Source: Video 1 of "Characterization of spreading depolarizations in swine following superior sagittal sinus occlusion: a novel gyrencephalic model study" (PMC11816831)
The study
The authors surgically clip the middle third of the superior sagittal sinus, the large midline vein, in anaesthetised, ventilated female German Landrace swine. They monitor the exposed, folded cortex for spreading depolarizations using electrode strips and optical imaging.

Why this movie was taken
It is the example of intrinsic optical signal (IOS) imaging after the occlusion. No dye or genetic marker is used. A camera above the craniotomy views the cortex through a 564 nm filter, so reflected light mainly reports total haemoglobin, a surrogate for regional cerebral blood volume (CBV). Colour is overlaid on the cortical image: red means higher CBV (lower IOS), purple/blue means lower CBV (higher IOS), as on the colour bar. One view: right hemisphere at top, left at bottom, clip labelled at the right edge. Images were acquired at one per second and elastically registered to reduce movement; residual movement and glare may also be coloured. No clock or scale bar is visible; the time since clipping and playback speed are not stated.

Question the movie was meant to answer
Does cortical blood volume change after sinus occlusion, and if so where, when and in which direction in each hemisphere?

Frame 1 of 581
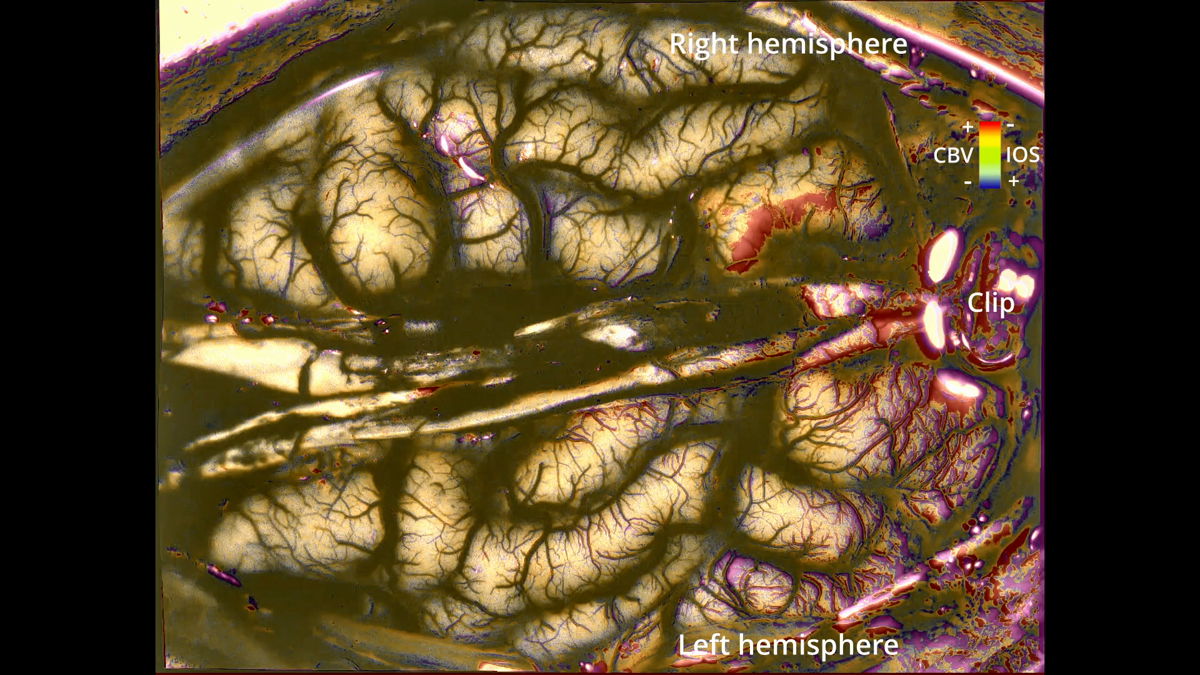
The two hemispheres of a pig's cortex lie exposed on either side of the midline, their gyri covered by branching pial arteries and veins, which look dark because haemoglobin absorbs 564 nm light. Normally, surface veins carry blood from the gyri toward the superior sagittal sinus. Clipping the sinus should raise venous pressure upstream, distend veins and capillaries and slow perfusion, unless collateral veins reroute the outflow. If tissue then runs short of energy, neurons and glia may lose their ion gradients in a spreading depolarization, a wave that in other cortex travels at a few millimetres per minute and drags a change in vessel calibre behind it.

The clip is already in place, and most gyri sit near their reference blood volume with vessels still sharply outlined. The exception is the right-hemisphere gyrus nearest the clip, where a curved band of parenchyma holds more blood. Because the band crosses tissue rather than tracing one vein, it could be the hyperaemic front of a depolarization, though local congestion is equally possible; only its movement can decide. On the left, the signal near the clip hugs vessel edges and glare, so it probably reflects residual motion, and no comparable tissue band is evident there.

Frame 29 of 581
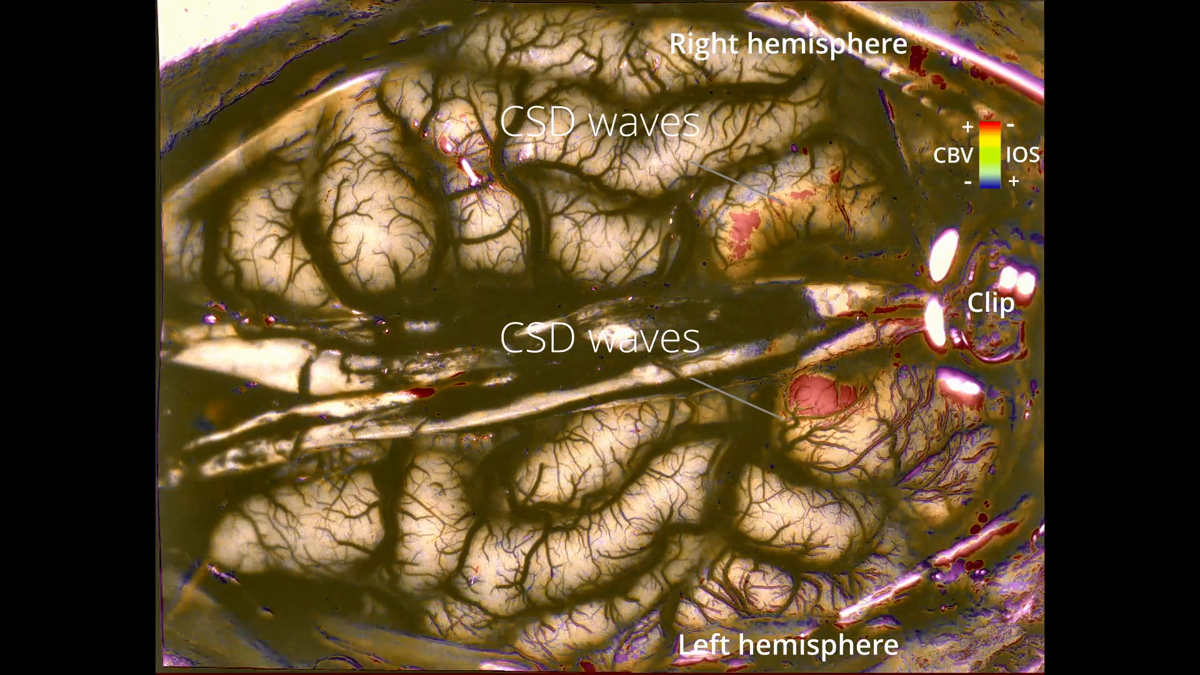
The left hemisphere now appears to start its own spreading depolarization. At the midline edge of the gyrus nearest the clip, a small patch of parenchyma gains blood volume and then expands steadily outward as one continuous area. It crosses fine pial branches instead of following a vein's territory, which favours a wave passing from cell to cell over simple congestion. Depolarizing neurons and glia probably release potassium and glutamate, which recruit their neighbours, while dilating arterioles fill the tissue with blood. The patch is still filled rather than ring-shaped, so hyperaemia persists behind its edge.

On the right, the curved band thins and breaks into fragments with little clear advance, as expected if vessels there are returning toward their earlier tone. The authors label both sites as CSD waves, but blood volume alone cannot prove depolarization. The first note's left-right contrast was therefore temporary: the two sides are out of step, and distant gyri remain near reference.

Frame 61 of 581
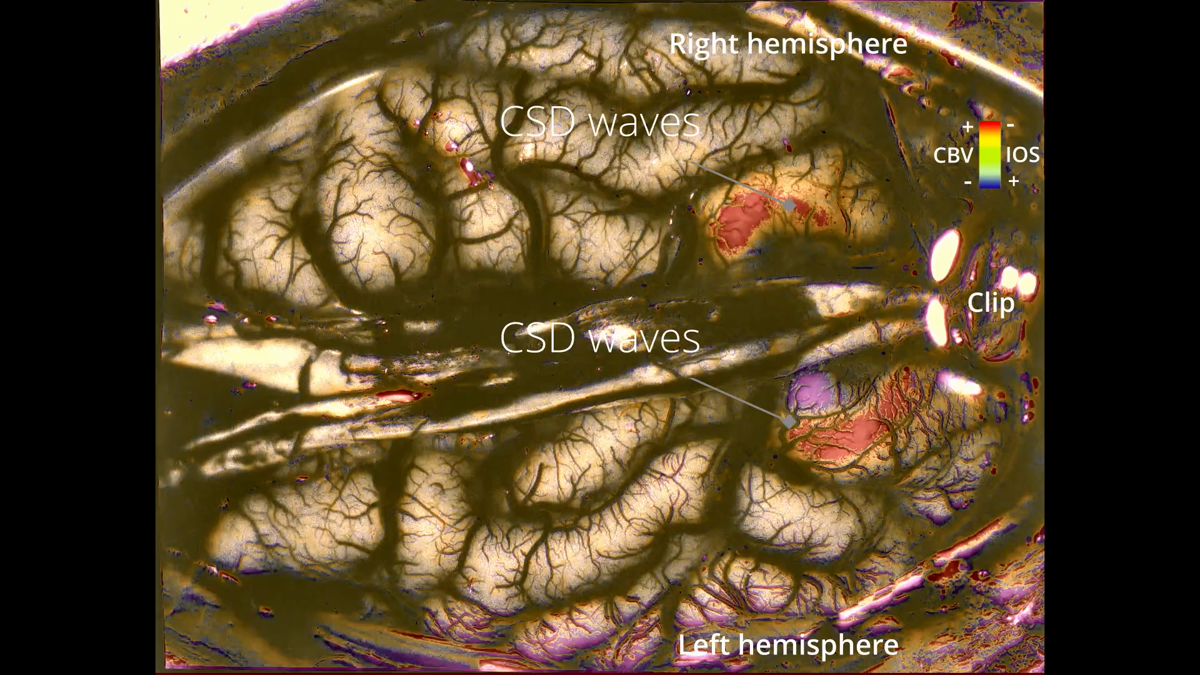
The left hemisphere now shows the sequence expected of a spreading depolarization: tissue gains blood volume, then loses it in the order it was reached. The filled patch has become a curved hyperaemic band that moves away from the midline and extends along the gyrus toward the clip, while the site of origin drops below reference and this low-volume zone widens behind it. Static venous congestion would not explain such a travelling reversal. Arterioles probably dilate as the wave arrives, then constrict as potassium and vasoconstrictor signals outlast it; in other cortex, oligaemia commonly follows. Swelling-related light scattering could add to the fall, and volume alone does not measure flow.

On the right, the fading I described did not last: the remaining patch refills, enlarges and gains fragments along the gyrus toward the clip. Hyperaemia there is therefore renewed, perhaps by another wave, and low volume is only just appearing as a thin rim along its midline edge. Distant gyri show no comparable tissue band.

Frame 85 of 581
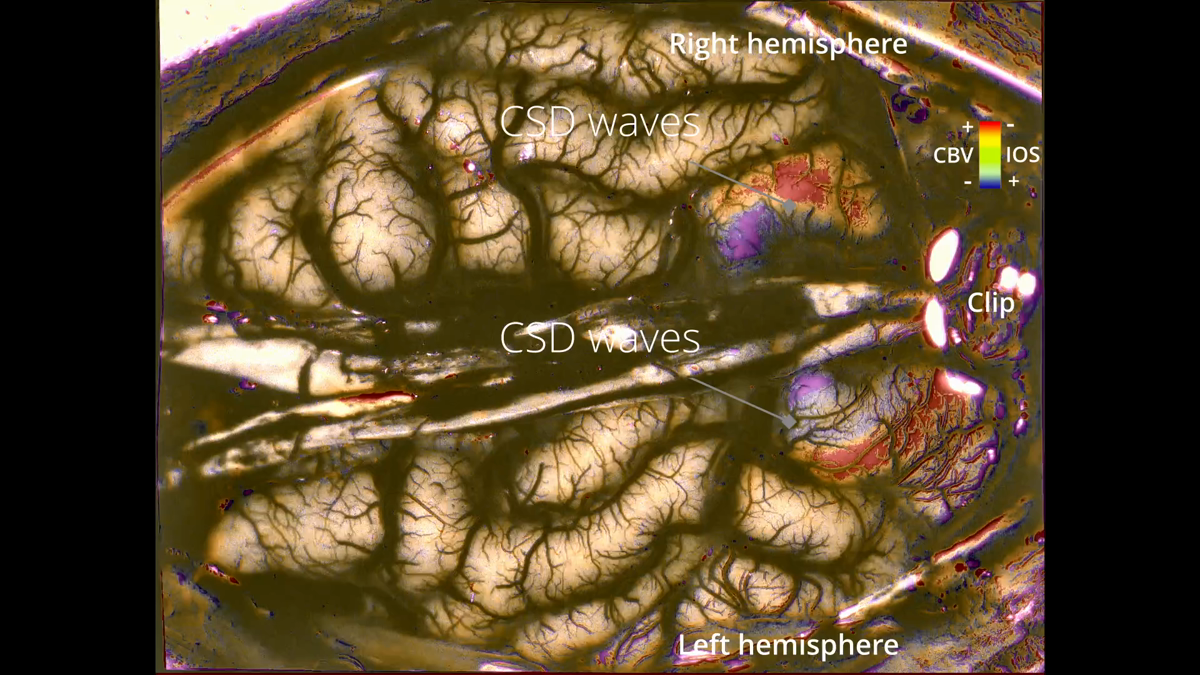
The right hemisphere now runs the same sequence as the left: the thin low-volume rim at the midline edge of the gyrus becomes a broad zone and spreads into parenchyma that was hyperaemic. Meanwhile the hyperaemic band moves away from the midline and toward the clip, clearing from its older end. This ordered reversal supports a renewed spreading depolarization over fixed venous congestion, with vessels probably dilating at the front and constricting behind it.

On the left, the band keeps advancing outward and toward the clip as its rear clears. The deepest low-volume patch shrinks toward the midline edge, while the broader wake is only mildly reduced, so vessels there may be partly regaining tone or cell swelling may be easing. Coloured vessel edges near the clip fluctuate and probably reflect motion, which blurs the front there. Neither wave visibly reaches the distant gyri.

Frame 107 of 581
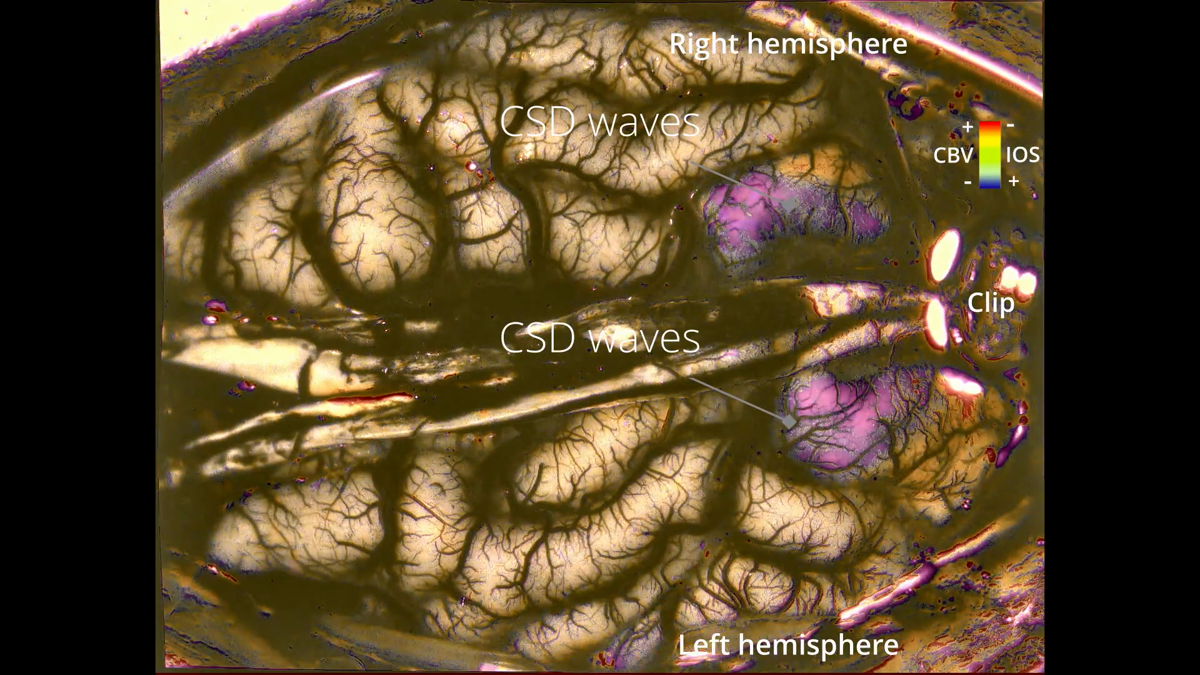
Both gyri nearest the clip are now passing from the hyperaemic to the low-volume phase. On the left, parenchyma loses blood from the midline outward, and the hyperaemic band breaks up into mildly raised volume on the outer and clip-facing side. The deepest patch does not recover as I suggested last time; it expands and deepens across the former wake, so vessel tone there was not returning.

On the right, the low-volume zone also grows away from the midline. A second deep focus appears nearer the clip, in tissue that was recently hyperaemic, and the two become joined along the gyrus. This may reflect uneven constriction behind one wave rather than a new origin.

Outflow block alone should keep tissue engorged, so arterioles are probably constricting, perhaps with swollen astrocyte endfeet or pericytes narrowing capillaries. Volume cannot separate ordinary post-depolarization oligaemia from spreading ischaemia, and scattering from swollen cells may exaggerate the fall. Distant gyri still show no comparable change.

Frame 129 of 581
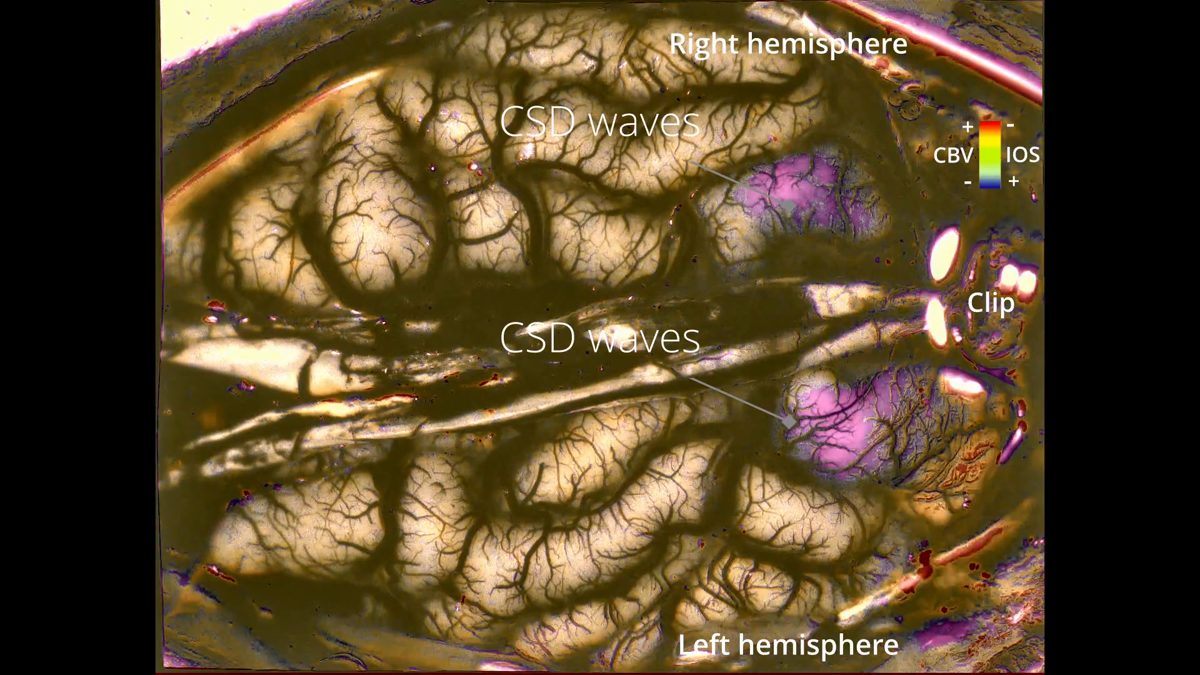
The low-volume phase is itself travelling, and the tissue it reached first is now recovering. On the right, the last hyperaemic rim on the gyrus's outer side gives way to low volume, while parenchyma at the midline edge and the end farthest from the clip returns close to reference. The separate deep focus near the clip softens and merges with the main zone, supporting uneven constriction behind one wave.

The left lags: low volume spreads toward the clip, leaving raised volume mainly at the outer, clip-facing corner, where flickering vessel edges reflect motion. Only a small patch at the midline edge has returned near reference, so my earlier statement that vessel tone was not returning no longer holds there.

Recovery in order of arrival suggests arterioles relax as pumps clear potassium, perhaps while cell swelling eases. It argues against fixed perfusion failure in the recovered tissue, although normal volume does not prove normal flow. Distant gyri show no comparable wave.

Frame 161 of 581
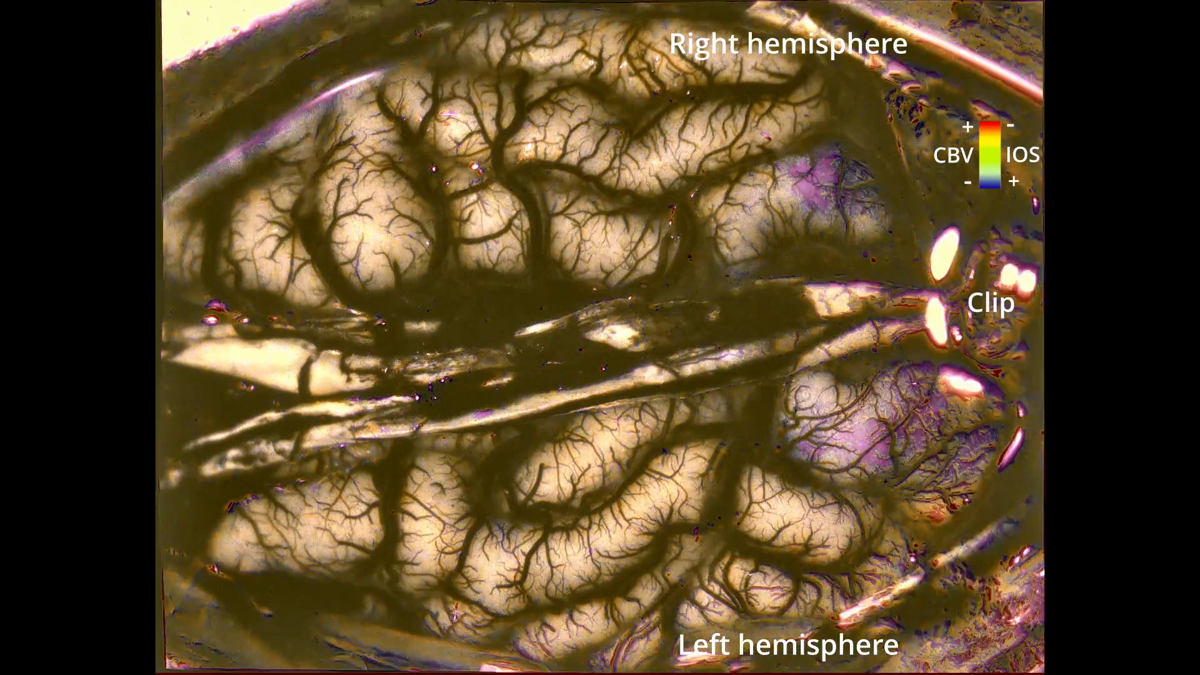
Both gyri nearest the clip are now recovering, and the tissue that lost blood first regains it first. On the right, the low-volume zone shrinks to a small, paler patch on the outer, clip-facing side, with the rest of the gyrus near reference. On the left, the deepest zone fades from the midline edge outward while milder low volume extends toward the clip. Hyperaemia at the outer corner gives way last, leaving only a remnant at the margin; a burst of vessel-edge motion partway through obscures that front.

Arterioles are probably relaxing and cells shedding swelling as ion pumps restore their gradients. The clip shows no sign of removal, so collateral drainage and arterial supply are probably enough for this. In other cortex, post-depolarization oligaemia often far outlasts the wave; here the low phase clears about as the wave finishes crossing the gyrus, so brief constriction or scattering fits better than the lasting oligaemia I suggested. Distant gyri show no convincing wave.

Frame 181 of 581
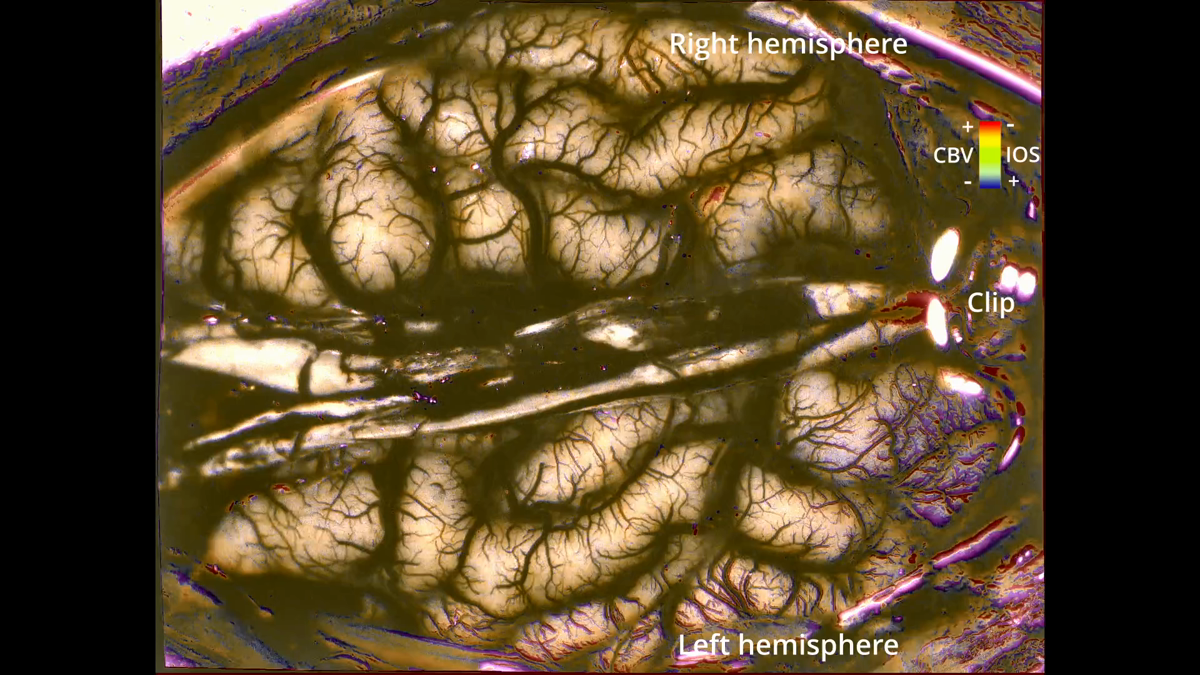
The right gyrus nearest the clip has almost completed its recovery, and a second hyperaemic event may be starting there. Its last low-volume patch fades to near reference, while a small focus of raised volume appears and strengthens at the outer sulcal edge, at the end farthest from the clip. That end was among the first tissue to recover, so its neurons and glia may be excitable again and entering a new spreading depolarization. The focus is still small and not yet spreading, so local vessel filling remains possible. Across the sulcus, the clip half of the long gyrus also gains volume mildly along its edges, as does tissue around the vessels of the most lateral gyrus. These rises are weak and do not travel, so venous filling or drift in the reference could explain them as well as a wave hidden in the sulcus.

On the left, low volume retreats from the midline side and persists, more weakly, toward the clip. The outer corner loses its hyperaemic remnant and falls below reference, although motion at vessel edges obscures its depth. Constriction or cell swelling is thus resolving in order of arrival.

Signal also rises in midline tissue beside the clip, probably from pooled blood or motion rather than cortical hyperaemia. Distant gyri show no convincing wave.

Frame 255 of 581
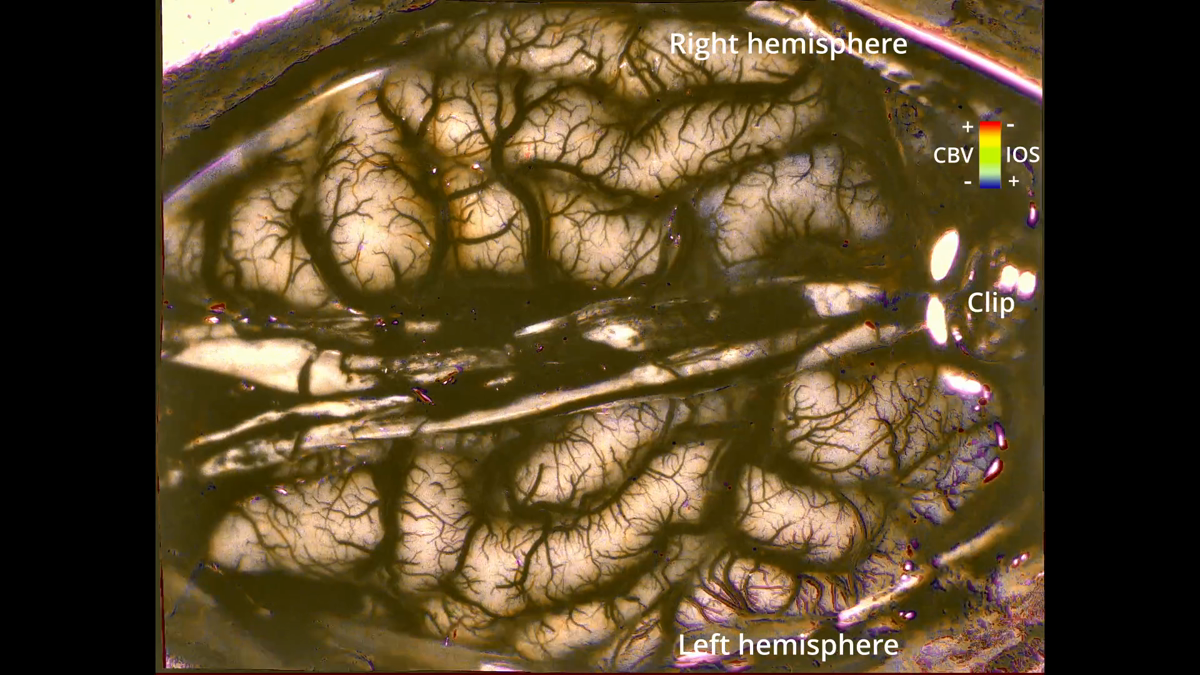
The small right-hemisphere focus probably was a second depolarization, but one that stayed local in visible cortex. Its raised volume enlarges slightly and shifts toward the midline along the sulcal edge, then the tissue reverses to low volume in the same order, and this also fades by the end. The local vessel filling I left open would not readily explain this dilation-then-constriction order. No hyperaemic band crosses the gyrus; only a mild low-volume haze reaches toward the clip. Neurons and glia there may still be partly refractory after the first wave, or the wave may have run mainly within the sulcus, out of view. The mild rises on the long gyrus and most lateral gyrus stay in place and then weaken without a low-volume wake, unlike the depolarizations seen so far.

On the left, low volume clears from the rest of the gyrus but first strengthens across the outer, clip-facing corner, the tissue that filled last. It stays deep there until about frame 230 and then nearly resolves. Constriction thus reaches the corner late and lifts late, completing recovery in order of arrival despite the clip. The midline signal beside the clip disappears without spreading, so it was not a cortical wave.

A faint rise now borders sulcal vessels among right gyri farther from the clip; it is too weak and recent to call a depolarization.

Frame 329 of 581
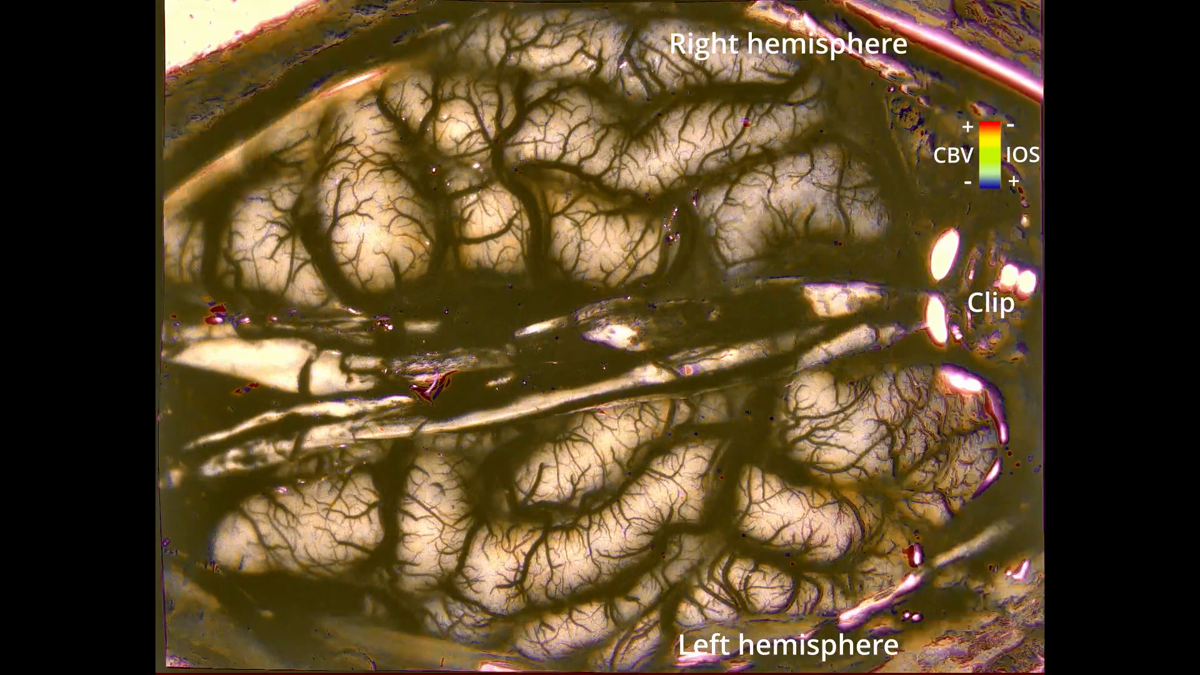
Both gyri nearest the clip are now largely quiet. On the left, the last low volume at the outer, clip-facing corner disappears, leaving parenchyma near reference; paired bright and dark vessel edges that come and go there are motion, not a new wave. At the very end, a faint rise appears along the sulcus between this gyrus and its lateral neighbour, too weak to interpret. On the right, a mild low-volume haze waxes and wanes without travelling, so recovery is less complete than I described. Vessels there may keep slightly raised tone, a weak form of the oligaemia I had discounted, although drift in the reference could look similar.

The faint rise among right gyri farther from the clip does develop: raised volume strengthens in the small neighbouring gyrus, then extends to the bank of the clip-side gyrus across the sulcus, where it persists and is only beginning to weaken. This may be a weak depolarization, partly hidden in the sulcus, or slow filling as collateral veins take up outflow. The rise lasts longer than the earlier hyperaemic fronts and shows no sharp front or clear low-volume wake, so slow filling is the better fit, but its cause stays open.

